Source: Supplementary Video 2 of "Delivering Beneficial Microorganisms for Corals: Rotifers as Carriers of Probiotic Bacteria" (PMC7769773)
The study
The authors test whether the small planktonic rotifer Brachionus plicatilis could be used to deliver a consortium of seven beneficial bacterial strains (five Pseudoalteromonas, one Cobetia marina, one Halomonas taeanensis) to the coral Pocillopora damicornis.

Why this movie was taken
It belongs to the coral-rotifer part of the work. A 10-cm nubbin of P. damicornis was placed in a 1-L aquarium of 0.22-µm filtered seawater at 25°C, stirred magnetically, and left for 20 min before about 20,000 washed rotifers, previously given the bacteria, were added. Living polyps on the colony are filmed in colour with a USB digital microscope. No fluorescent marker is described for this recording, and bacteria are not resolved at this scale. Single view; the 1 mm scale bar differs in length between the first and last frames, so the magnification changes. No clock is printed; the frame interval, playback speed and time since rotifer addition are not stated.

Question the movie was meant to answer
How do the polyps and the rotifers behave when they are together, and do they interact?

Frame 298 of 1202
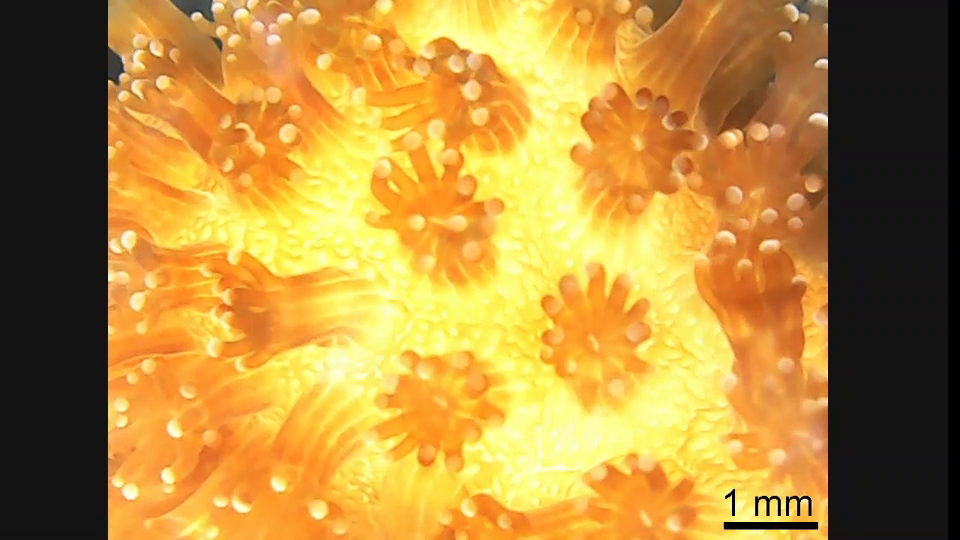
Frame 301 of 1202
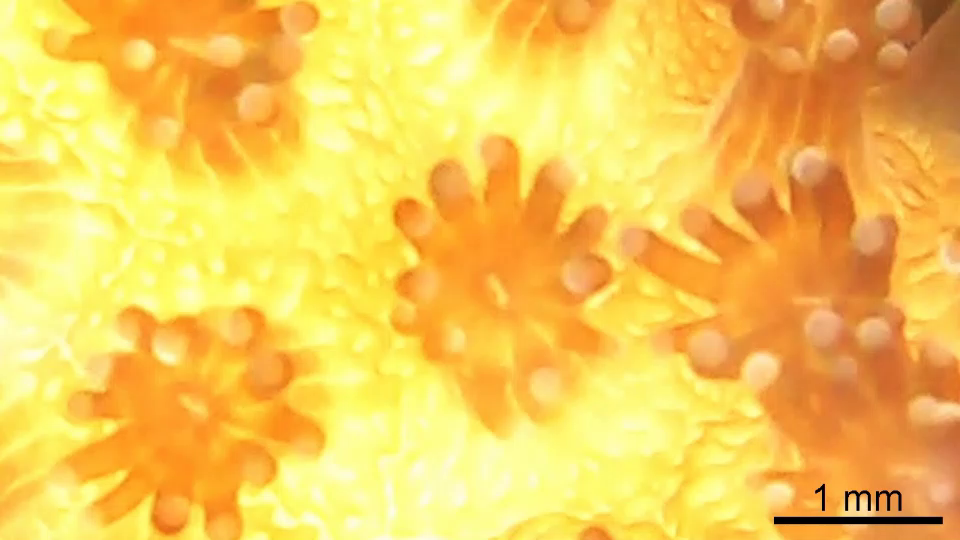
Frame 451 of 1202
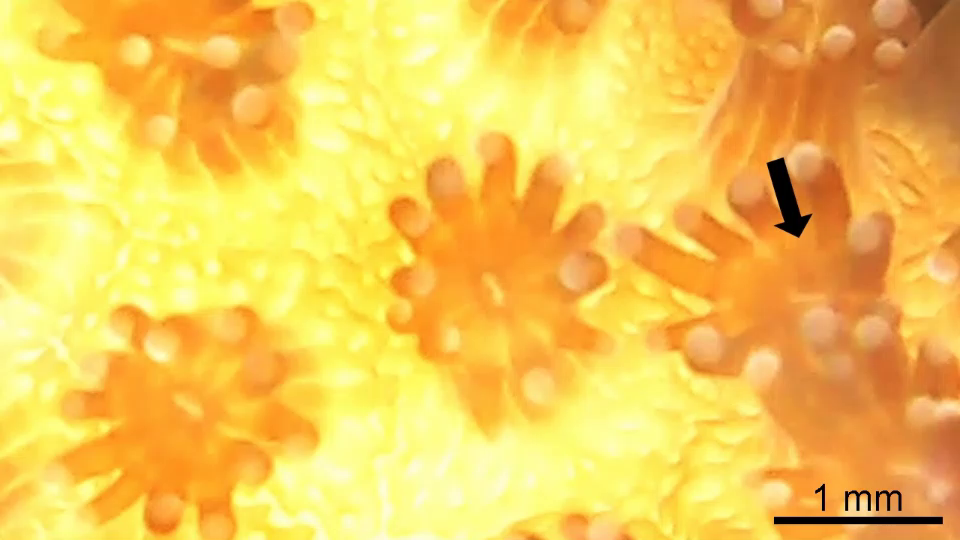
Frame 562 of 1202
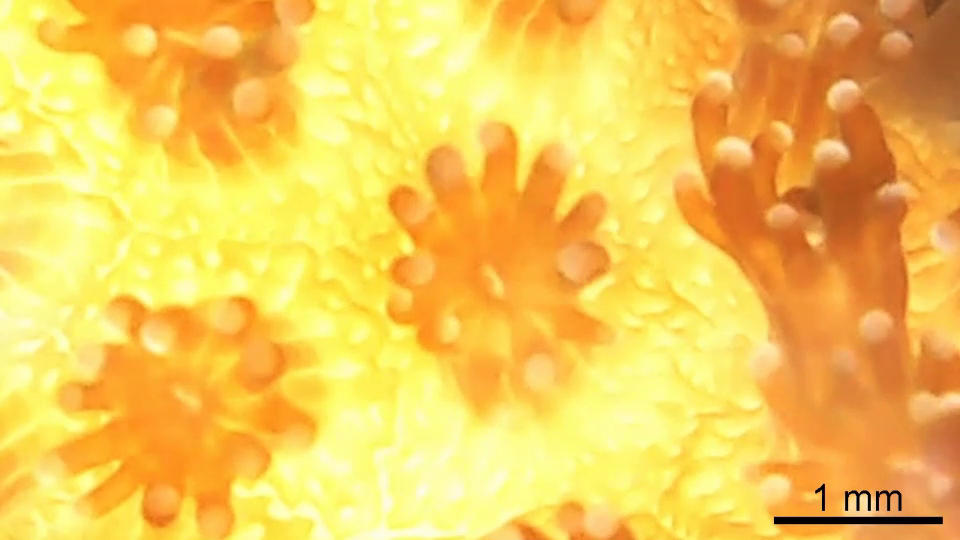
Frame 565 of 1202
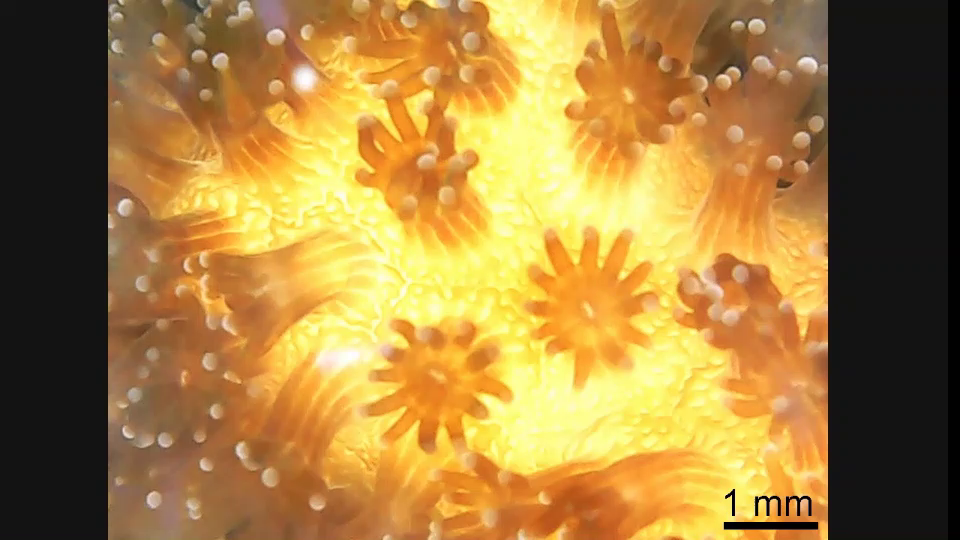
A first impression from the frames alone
Swimmer slows, nearly halts, then moves again toward the mouth long before the tentacles react. The marker nearly stops over the crown from about frame 412 to 451. It then shifts about 0.2 mm further over the disc by about 472 and stops, and the fold starts about 18 frames later. A probable rotifer is therefore over the crown for more than 100 frames before any tentacle moves. A nematocyst strike followed by an immediate fold would not predict this delay. One guess is that mucus or disc cilia hold and carry the animal first, and that folding is a second step triggered by its position or by accumulated stimulation. The rotifer could also have been swimming freely above the disc and landed late. The body is not visible against the tissue here, so the pause rests on the authors' arrow.

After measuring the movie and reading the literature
Rotifer lingers on coral polyp before it folds
In both marked captures in this film, a small swimmer, probably a rotifer, was over the coral polyp for about 120 video frames before the tentacles folded, but its clear slow-down among the tentacles was seen in only one, and the film cannot show whether or when it was touched, stung or carried.

The proposed pause cannot be confirmed in the animal itself: from frames 406 to 454 the body cannot be told from coral tissue, and only the authors' arrow marks it. Nor could contact, depth, stinging or mucus be tested. What survives is narrower: in 2 of 2 marked captures, a probable rotifer was over the crown for about 120 frames before folding.

The arrow was described correctly. It nearly halts at 412-451, moves inward about 0.17 mm, and parks at 472. All seven tracked tentacle tips remain within 2.4 pixels until 487; folding begins at 490-493. The enlarged clip repeats the opening clip 300 frames later, so an arrow-free view exists.

That view shows a real body slowing from about 7 to 1.3 pixels per frame, nearly stopping at 382-388 between two tentacle bases, then creeping inward until 400. Thus there is a slow-down, but it precedes the reported pause. A faint spot later appears where the arrow parks. It is the only persistent disc feature in all nine sampled frames 463-487; four control tests found none. That it is the same animal is inference.

The second capture is a partial repeat. A body moves inward over the crown without a halt, so the slow-down is clear in 1 of 2 events and the pause does not recur. A strong near-fixed spot appears from about 970, before folding at 991-997. It lies beside a bright slit, and other swimmers cross nearby, so its identity is uncertain.

Known coral feeding explains this most simply: prey is held, moved inward and enclosed. A Galaxea study proposes stinging-cell entanglement followed by ciliary and mucus transport. The delay does not rule out an early sting, since discharge is invisible and folding may follow later. Late landing by a free swimmer remains possible. The places where tentacles first bend do not agree on a trigger: they flank the first stall in one event and lie away from the entry path in the other.

The source text and figures examined report capture, not this timing. The nearest paper opened illustrates staged brine-shrimp ingestion in the same coral. What remains is a small measured description of rotifer residence before folding, in two selected events. There is no clock, and the printed scales differ by 11% from the measured zoom.

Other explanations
1. Free swimming above the disc, landing late: about 30%. FOR: one view; event 2 has no halt; other bright bodies cross the second crown at 931-967 without immediate folding. AGAINST: near-zero speed in the gap in event 1, and fixed late spots. Not excluded.
2. Annotation accounts for the 412-451 pause: about 45% for that interval only. FOR: arrow fixed on screen 472-499 while tissue drifts, and no body measurable at 406-454. AGAINST: the arrow-free clip shows the earlier slow-down and a displaced late spot, which passes its control tests.
3. Early sting or adhesive hold, with a delayed muscular response: compatible with the best account. A delay between arrival and folding does not argue against early discharge, which is invisible here.
4. Colony or camera shift as trigger: about 5-8%. FOR: field shift at 478-481, about 9-12 frames before event 1 folds. AGAINST: a similar shift at 451-454 produced none, and the control polyps did not fold.
5. Spontaneous contraction, selected for showing: about 10%; no denominator of passing animals without folding was obtained.
6. Event 2's late spot is slit/tissue change or another swimmer: about 35%. The slit template stays within about 1 px until 994, but the spot adjoins it.

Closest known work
Nearest: PMC12649638 (passages opened), same coral, Pocillopora damicornis. Its figure caption illustrates brine-shrimp capture and ingestion step by step, starting near the mouth. What is left here: rotifer prey and a measured stay of about 120 frames before folding in 2 events.
PMC7430897 (opened): Galaxea; proposes cnidae, then cilia with mobile mucus to the mouth. Same proposed sequence; evidence is histology and expression, not prey tracks.
PMC6488191 (opened): mushroom corals move sea slugs to the mouth, mostly by tentacles, at 10-40 mm/min; much larger prey.
PMC13319206 (opened): black-coral ciliary flow carries particles toward mouths; suggests cilia for small food and tentacles for larger Artemia.
PMC8795188 (opened): prolonged inspection of microplastic by Stylophora polyps; not live prey.
PMC7250568 (search abstract only): anemone stinging cells integrate cues; not this delay.

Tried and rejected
Plain median subtraction was dominated by drift. Continuous tracking failed at 406-454, although the detector found the clear earlier body. In event 2 unrelated bright features often outscored the tracked body, and its identity at 955-970 is uncertain. Matching the second wide clip to the second zoom was ambiguous (0.52-0.57), so event 2 lacks an arrow-free check. The left-tip track in event 2 hit its search limit and was rejected. Seconds were not calculated. A final literature search was refused at the limit, so absence from print is not established.

